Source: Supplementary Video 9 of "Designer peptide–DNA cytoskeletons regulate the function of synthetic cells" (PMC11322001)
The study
The authors build artificial, cell-free "synthetic cells": water-in-oil droplets containing filaments that self-assemble from a short peptide (Fmoc-FF, called FF), with or without DNA crosslinkers joining the filaments. They ask how such an artificial cytoskeleton affects the droplet and its contents. No living cells are filmed.

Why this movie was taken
It is the peptide-only condition (FF, no DNA crosslinker) in a set of bead-tracking movies; companion movies show droplets with crosslinked filaments. Green: 1 µm carboxylated polystyrene microspheres used as probe particles. Red: peptide filaments, stained with Nile red according to the methods for these droplets. One droplet, without a lipid coat, is imaged by confocal microscopy in a single plane at its equator, so beads can move in and out of focus. The methods give 1 frame per second for 100 s; the printed clock appears to be min:s. Scale bar 30 µm. The logo at lower left, and any fading to or from black, are video editing and not part of the sample.

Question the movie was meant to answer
How do micrometre-sized particles move, and where are they, in a droplet containing peptide filaments without DNA crosslinkers?

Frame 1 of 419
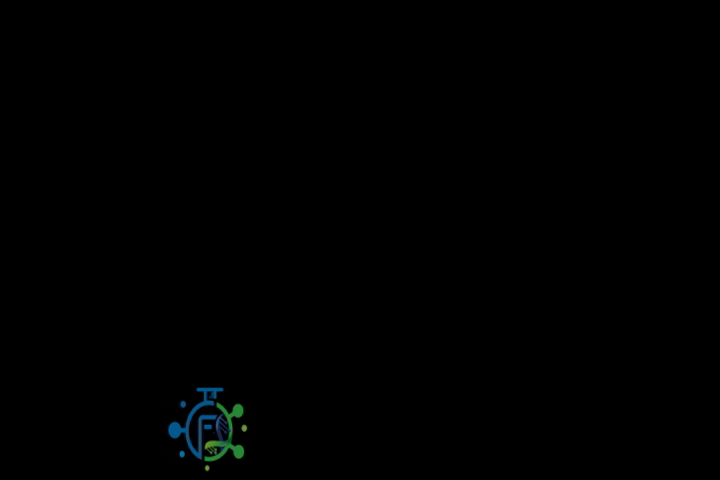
This system is a cell-free droplet of water in oil, built to ask what a minimal cytoskeleton does to the material inside it. Its scaffold is Fmoc-FF, a short aromatic peptide. In other work its molecules stack through their Fmoc and phenyl rings and hydrogen-bond into β-sheet-like fibrils, which entangle and can gel. Nile red lights up in their hydrophobic environment, so its signal reports where assembled peptide lies. Here no DNA crosslinkers join the filaments, so any network must rely on entanglement and weak contacts between fibres.

The 1 µm carboxylated beads stand in for large cytoplasmic cargo. With no motors or fuel described, they should move only by thermal agitation, flow or droplet drift. In plain water such a bead would diffuse roughly 1 µm in a second and over 10 µm in 100 s. Beads caged by a mesh finer than themselves, or stuck to fibres, would instead jiggle in place, while beads excluded from a dense network would collect in peptide-poor regions or at the oil interface.

The system's starting state cannot be read yet: the opening frame is still black before the fade-in, showing no droplet, filaments or beads. That darkness says nothing about peptide assembly or bead mobility.

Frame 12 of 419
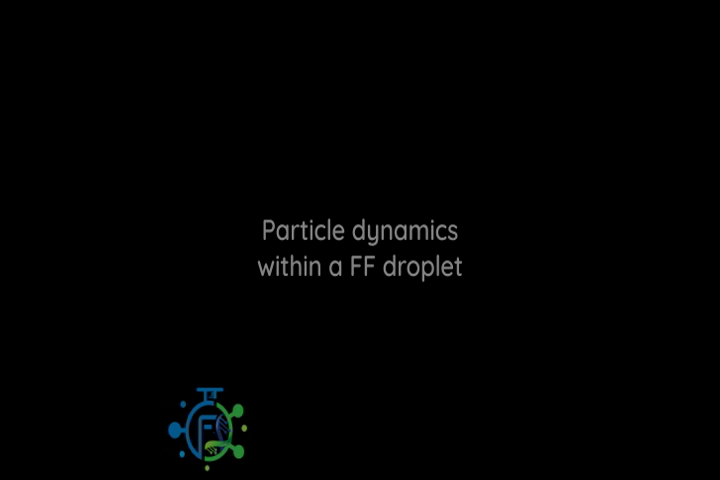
The droplet, its peptide filaments and its beads are still out of view: only a title card, "Particle dynamics within a FF droplet", has faded in, so these frames carry no evidence about filament assembly or bead motion. The title does confirm the condition, peptide alone, and that the beads are the readout.

One point will matter once the sample appears. The recording samples beads once per second in a single optical plane, so a freely diffusing bead would probably hop by about its own diameter between images and often drop out of focus, whereas a bead held by filaments should stay in the plane and keep its neighbours. Persistence in focus is therefore itself a clue to confinement, though a bead resting at the oil interface could persist too.

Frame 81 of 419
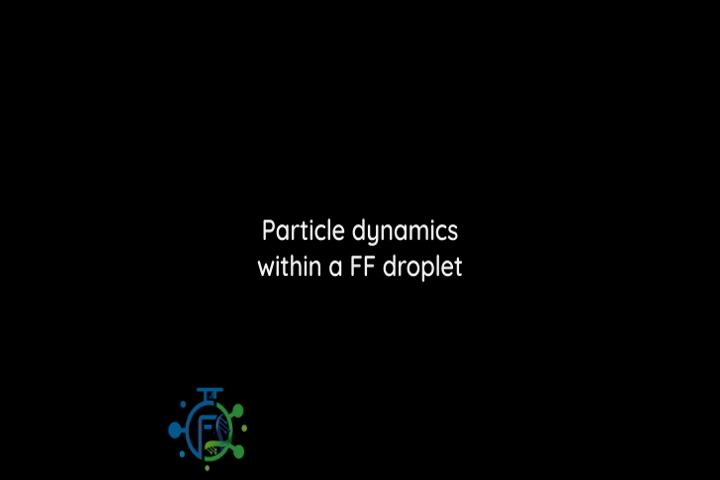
The droplet has still not appeared: only the title card is shown through this interval, so neither the peptide filaments nor the beads have revealed anything, and no experimental time can be counted against them yet.

When the droplet does come into view, the first image should already carry information, because where the beads sit relative to the Nile red signal reflects how the filaments and beads sorted themselves before recording began. Beads scattered among filaments would suggest a mesh open or weak enough to admit them, or fibres that formed around them; beads gathered outside the peptide-rich region would point to exclusion. Position alone cannot tell trapped beads from free ones, though. That needs their displacement over successive seconds, checked against any movement of the filaments themselves, since beads and filaments shifting together would mean drift or flow of the whole interior.

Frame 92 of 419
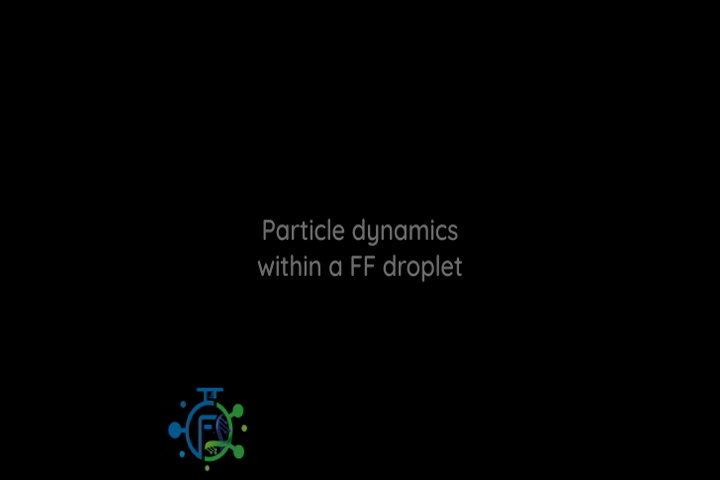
The peptide filaments and beads remain unseen, because only the title card is fading out, an editing step that says nothing about how the droplet behaves. No change in the system can be reported, and no experimental time has yet been shown to pass.

One caution applies to the coming images. The beads carry surface carboxylates, and Fmoc-FF ends in a carboxyl group unless it has been modified, so near neutral pH both may be at least partly negatively charged. That would probably weaken direct sticking, though hydrophobic contact between polystyrene and the peptide's aromatic groups could still bind them. A bead that stays put could therefore be glued to a fibre rather than caged by a mesh. A caged bead should still rattle within its pore, whereas a glued one should move only as its fibre does, although rattling smaller than the optical resolution would hide that difference.

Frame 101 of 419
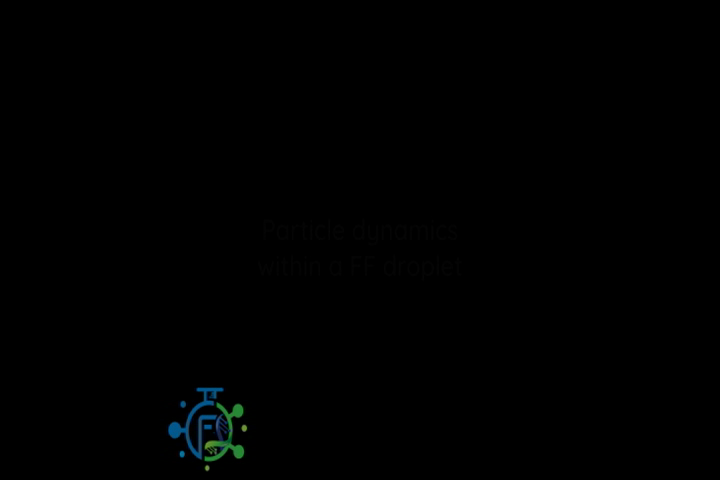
The droplet, its peptide filaments and its beads are still not on view: the title has now faded almost to black, so this interval tells us nothing about assembly or bead motion, and no experimental clock has appeared.

One more alternative should be kept in mind for the recording itself. Polystyrene is slightly denser than water, so a free 1 µm bead would sink only a few micrometres over 100 s, less than its thermal wandering in the same time. Over the longer, unstated wait between making the droplet and imaging it, though, unsupported beads could settle toward the bottom and leave the equator sparse. Beads still present at the equator would therefore be weak evidence that filaments hold them up, or that the droplet was imaged soon after it was made or mixed by internal flow.

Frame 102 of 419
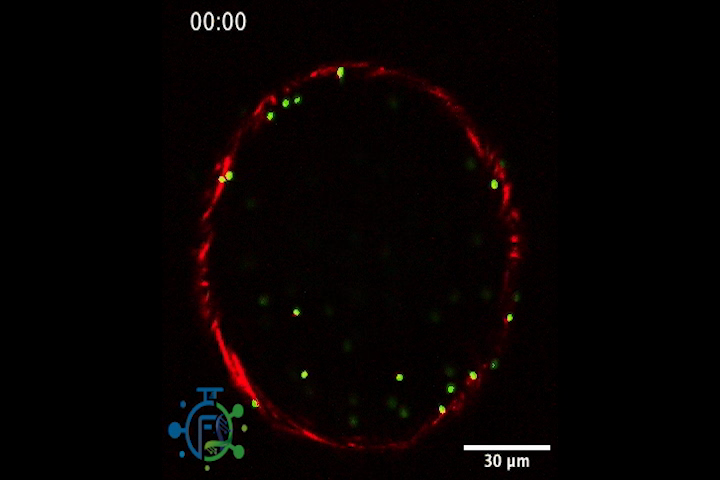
The peptide filaments have gathered at the droplet's edge instead of spanning its interior: at 00:00, Nile red marks a patchy shell of streaks and thicker bundles, mostly lying along the oil-water boundary, around a lumen with almost no filament signal. Fmoc-FF is amphiphilic, so its molecules or fibres probably adsorb at the uncoated interface, where bending around the boundary costs less than staying in bulk water. Fibres forming inside and then migrating outward would leave the same pattern, and sparse, thin fibres could still escape detection in the lumen.

The beads are sorted less strictly. Most of those in sharp focus sit on or just inside the shell, some overlapping peptide, but three lie well inside the lumen along with many blurred ones above or below the plane. The lumen therefore admits beads, and no visible mesh surrounds them there. It does not hold them evenly: all three sharp lumen beads and most blurred ones lie in its lower half, whereas beads at the shell occur around much of the boundary. Interfacial adsorption or sticking to fibres could explain the rim beads. One image cannot show mobility, but lumen beads should be freer than rim beads.

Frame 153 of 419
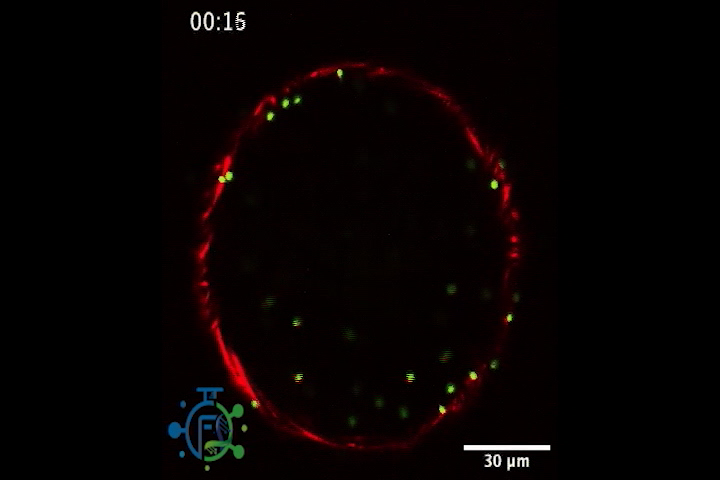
Two mobility classes now separate: beads in the lumen wander, while nearly all sharply focused beads at the peptide shell stay put over 16 s, supporting the earlier prediction. Three lumen beads end about 2-4 µm from where they began, in different directions and with reversals on the way. The shell stays still, ruling out drift or rotation of the whole droplet. Uncoordinated steps of this size fit thermal diffusion in a watery, mesh-free lumen, though three tracks cannot exclude modest slowing.

At the shell's top, a second bead becomes distinct by 7 s, then moves inward and fades from focus, so being near the shell does not guarantee capture. Several other beads stay fixed a few micrometres inside the visible peptide, probably held by thin fibres too faint to see.

The Nile red spots beside lumen beads change side from image to image, so they probably reflect bead motion between channel exposures rather than attached peptide.

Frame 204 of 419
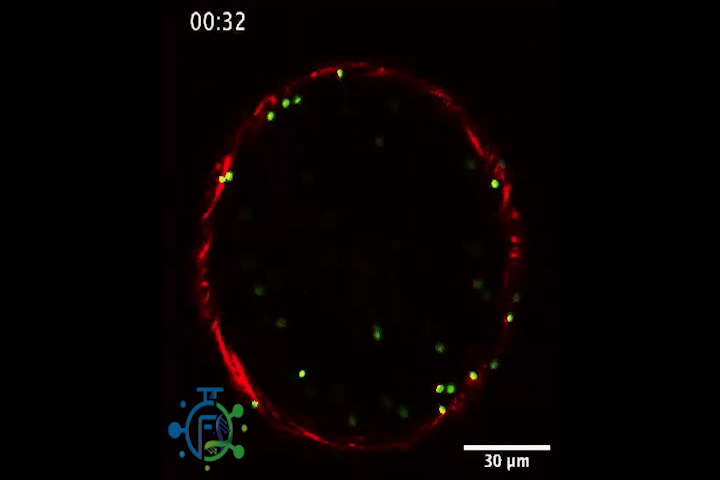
The lumen keeps behaving like open fluid while the peptide shell and its beads hold still. From 16 to 32 s, one sharp lumen bead travels about 11 µm toward the lower-right shell, ending a few micrometres from a fixed bead. Two on the left shift about 5 µm, and another stays within about 3 µm. Free diffusion predicts roughly 5 µm in the plane over 16 s, so this spread probably needs no cage or driving force; the long run alone does not show attraction to the shell. Two central beads overlap and part repeatedly from about 19 s, overlapping again at 32 s, which could be brief contact or simply different depths, and another blurred bead appears in the upper lumen.

Two blurred beads about 8 µm inside the lower shell do not move, unlike their neighbours. Fibres outside the focal plane or too faint to detect probably tether them, so the immobilizing zone seems to reach deeper, at least in places, than Nile red shows. Attachment to the shell itself above or below the plane is less likely, because a sphere this wide curves in by 8 µm only about 30 µm from its equator. "Mesh-free" therefore fits only the more central lumen.

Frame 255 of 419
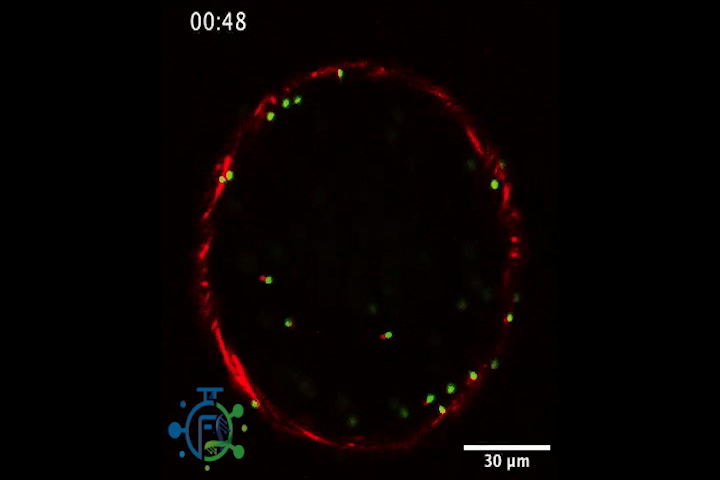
The lumen beads diffuse in three dimensions, while the peptide shell and its beads remain locked in place. Between 32 and 48 s, one sharp bead in the lower lumen blurs almost out of view as two on the left come into focus, shifting about 3 and 5 µm. Shell beads keep their focus throughout, so these opposite changes reflect real movement in depth, as expected without a dense mesh. A dim bead in the right lumen parts from an even dimmer neighbour and climbs about 8 µm between 41 and 48 s, so movement out of the plane's focus is as free as movement within it.

The overlapping central beads separate: one stays sharp while the other remains dim, ending about 9 µm away. They were therefore probably at different depths, with no sign of lasting adhesion.

The bead that had approached the lower-right shell moves a further 4 µm, roughly alongside it, while its neighbours stay fixed. Reaching this zone did not immobilize it, so holding is probably local, needing contact with a fibre or the interface. The two blurred beads inside the lower shell still do not move, consistent with tethering by undetected fibres.

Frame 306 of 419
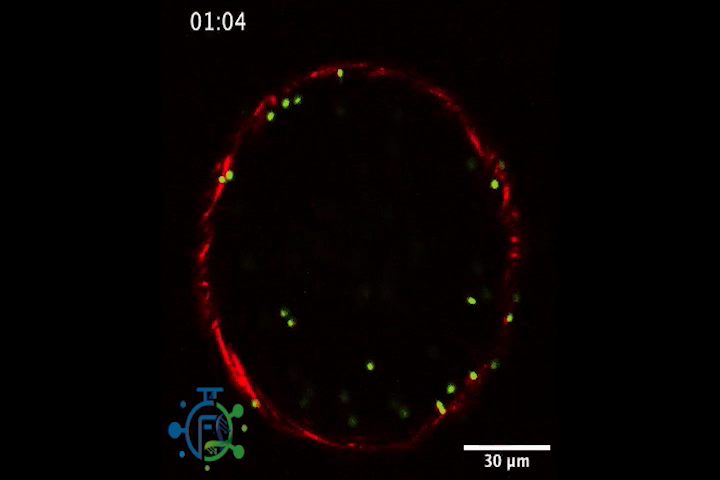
The lumen beads remain unconfined, and some now travel far, though diffusion can still account for it. From 48 to 64 s, the central bead moves about 11 µm toward the lower shell and the upper of the two left beads about 11 µm the same way, both in mostly persistent steps. The second left bead blurs, then refocuses about 1 µm from its start, while the right lumen bead moves only about 3 µm, slightly upward. Free diffusion in water gives a typical displacement of 5-6 µm over 16 s and carries roughly one bead in fifty as far as 11 µm. Two parallel runs among so few beads therefore leave slow circulation possible, but a current that swept the upper left bead to within 4 µm of its neighbour should have moved that neighbour too. Whole-droplet drift is excluded because the peptide shell stays fixed.

The bead near the lower-right shell shifts about 4 µm and overlaps a fixed bead by 62-64 s. This may be the start of capture, but only continued immobility would show binding. The two blurred lower beads remain fixed, so any flow does not dislodge them.

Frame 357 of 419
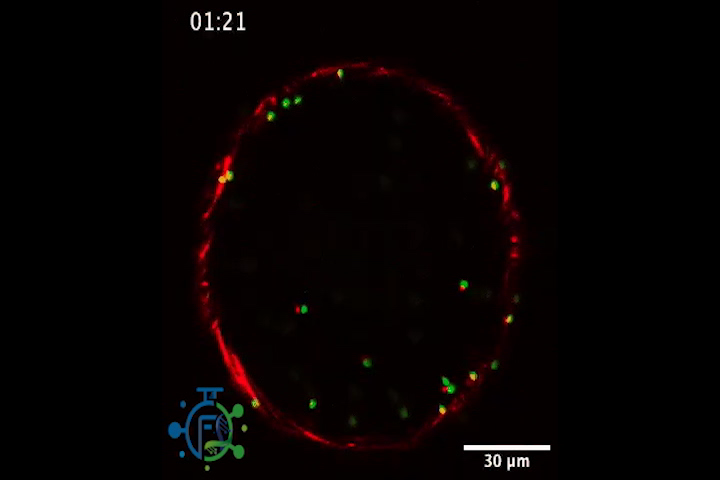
The bead that looked as if it might be captured at the lower-right shell was not: it separates from the fixed bead by 67 s, drops back against it between the two fixed beads at 70-72 s, then moves up beside the shell to touch or overlap the second fixed bead from about 74 to 81 s, ending about 7 µm from where it began. Repeated close approach to this peptide-rich edge therefore does not ensure adhesion, perhaps because weak or repulsive surface contacts leave the bead free unless it meets a suitable fibre.

The case for flow weakens. The central bead stops running downward and ends within 2 µm of its start, the right lumen bead moves about 6 µm upward, and the upper left bead about 7 µm, mostly sideways. These values scatter around the 5-6 µm expected from free diffusion, with no common direction, though weak circulation is not excluded. The other left bead blurs away while one in the lower left sharpens, so beads still cross depths freely. The shell, its attached beads and the two blurred lower beads remain fixed.

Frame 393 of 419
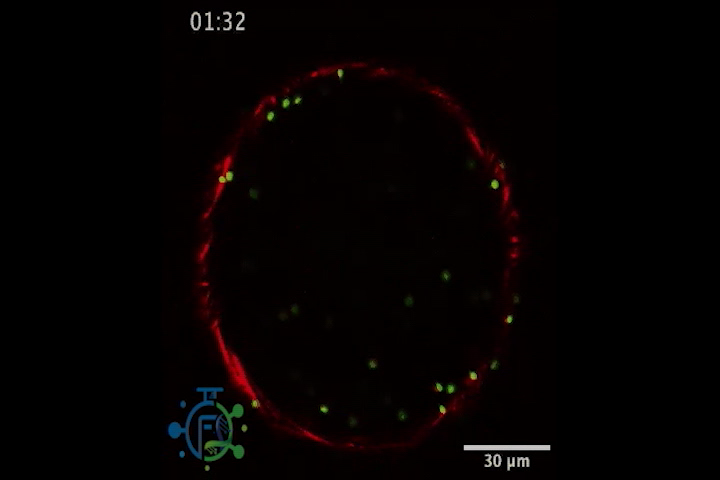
The loose bead at the lower-right shell still escapes capture: after overlapping a fixed bead at 81 s, it separates and moves around its inward side by about 2-5 µm while that neighbour stays put. It therefore shows no lasting bond to that bead or nearby peptide, though its lingering could reflect slower diffusion near the boundary or a long, loose tether.

Free diffusion in water predicts roughly 4 µm in the plane over these 11 s. The five tracked mobile beads end about 2-7 µm from their starts, in differing directions, which further weakens the case for circulation. The left lumen bead blurs by 84 s and sharpens again by 90 s, and a new bead appears in the central lumen by 88 s, so depth exchange continues; dimming at 92 s is partly the video's fade-out.

The shell and its beads remain fixed. Of the two blurred lower beads, one shifts by at most about 1 µm, compatible with flexible tethering or measurement error.

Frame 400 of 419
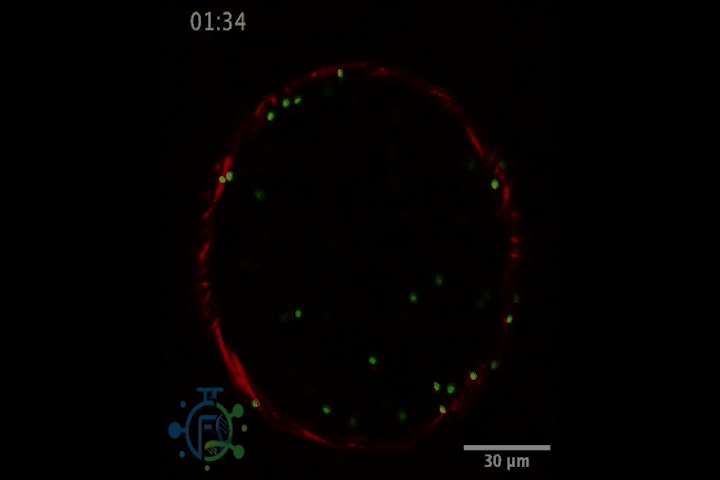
The lumen beads keep diffusing independently while the peptide shell and its attached beads hold still. Six mobile beads away from the lower-right shell move about 1-3 µm between 01:32 and 01:34, bracketing the roughly 2 µm in the plane expected from free diffusion in water over 2 s. The two right lumen beads step toward each other, the opposite of what a shared local current would do, so circulation loses a little more support, though two seconds cannot exclude weak flow. The left lumen bead sharpens while the video fades darker, so it really moved toward the focal plane.

Faint spots in the Nile red channel lie behind this bead and the lower central one, on the sides they moved from. That supports a delay between channel exposures over peptide riding on the beads.

The loose bead at the lower-right shell shifts only about 1 µm, too little to separate a long tether from ordinary diffusion. The two blurred lower beads stay fixed.

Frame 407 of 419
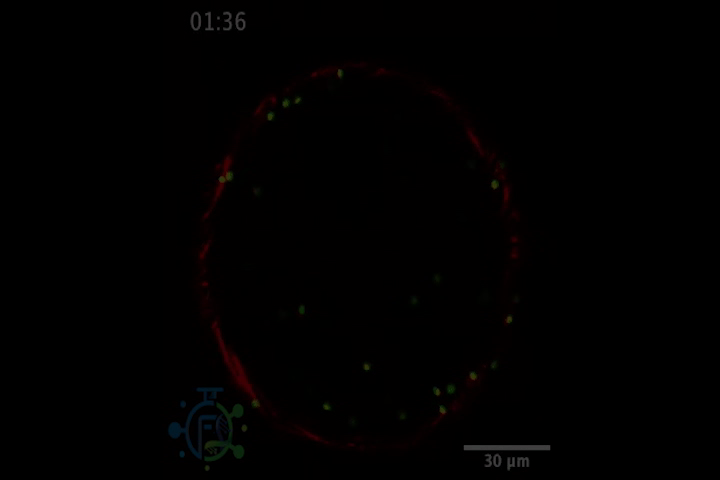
The lumen beads are still diffusing, and the peptide shell still holds its own beads fixed. Between 01:34 and 01:36, six mobile beads away from the lower-right shell shift about 1-3 µm, again around the roughly 2 µm expected in water over 2 s. The lower central bead goes furthest, down and left, while the left lumen bead moves up and right; the two right lumen beads, which had just approached each other, now stay about 11 µm apart. Such uncoordinated steps give no sign of a shared current. The right pair also dims sharply by 01:35, more than the nearby shell beads do under the same fade-out, so both probably drifted out of the focal plane.

The loose bead at the lower-right shell moves about 2 µm toward the boundary while its neighbour stays put. That step resembles free diffusion, so firm attachment is unlikely, though a long tether remains possible. The two blurred lower beads remain fixed.

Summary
In this cell-free droplet, about 112 µm wide, the Fmoc-FF filaments form a patchy shell at the oil-water boundary, leaving an interior with almost no detectable peptide. The amphiphilic peptide probably adsorbs at the uncoated interface, but the movie begins after assembly, so the route is unseen. In a companion movie, filaments sonicated before encapsulation also lie at the droplet edge, which favours adsorption over long filaments simply being pushed outward. The shell was already present at 00:00 and barely changed through 01:36.

The beads fell into two mobility classes. Most sharply focused shell beads stayed fixed to within about 0.2 µm, as did two blurred beads about 8 µm inside the lower shell. Lumen beads wandered and moved in and out of focus. Their mean squared displacement grew in proportion to time from 1 to 16 s, giving a diffusion coefficient near 0.5 µm²/s, about that of a 1 µm bead in water. Runs of about 11 µm between 00:16 and 01:04 raised the possibility of flow, but diffusion alone carries roughly 2% of beads that far in 16 s, and later steps had no common direction. One bead came within a few micrometres of the lower-right shell by 00:32, overlapped fixed beads repeatedly after 01:01, and was still moving at 01:36.

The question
Without DNA crosslinkers, micrometre-sized beads diffuse about as freely as in water in the part of the interior they occupy, but are largely immobile at the peptide-rich edge. Comparing frames 102, 204, 357 and 407 shows this: shell beads keep their positions while lumen beads rearrange. Frames 204-306 show exchange in depth, which argues against a dense mesh there.

The movie answers clearly where the beads are and that there are two mobility classes. The diffusion estimate rests on about a dozen tracks in one droplet and one plane at 1 frame per second, so modest slowing or weak flow cannot be excluded. It cannot identify what holds the edge beads. In the companion crosslinked (Am-A′m) droplet, filaments cross the interior and nearly all clearly focused beads, including those well inside, hold position over about 30 s, so the free lumen here goes with the absence of filaments from it; that compares one droplet of each kind.

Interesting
Mobile beads are very uneven: on average nearly six are detected in the lower half of the lumen and almost none in the upper half, throughout, although shell beads occur around much of the boundary. The asymmetry is certain here, its cause is not. At the measured diffusion, mixing across this droplet would take tens of minutes, so it could be left over from encapsulation; an undetected sparse barrier or a tilted or settled sample could also produce it. Re-imaging the same droplet after an hour, with z-stacks, would separate these.

Some beads stay fixed several micrometres inside the visible shell. Faint fibres may extend inward and tether them. I am sure of the immobility and moderately sure of the cause. Deeper z-stacks with a brighter peptide label, or pulling with optical tweezers, would test it.

A bead lingered at the lower-right edge for about a minute without sticking. Capture may need a rare contact, or the fixed beads may have been embedded during assembly; a long tether is also possible. Confidence is low from one bead. Adding beads before or after assembly, or changing their surface charge, would separate these.

The droplet's oval outline, about 1.2 times taller than wide, is almost certainly video stretching and not a shape held by the peptide shell: the factor matches the widescreen pixel ratio of this format, and FF droplets in the companion z-stack are round. The distances given here allow for it.

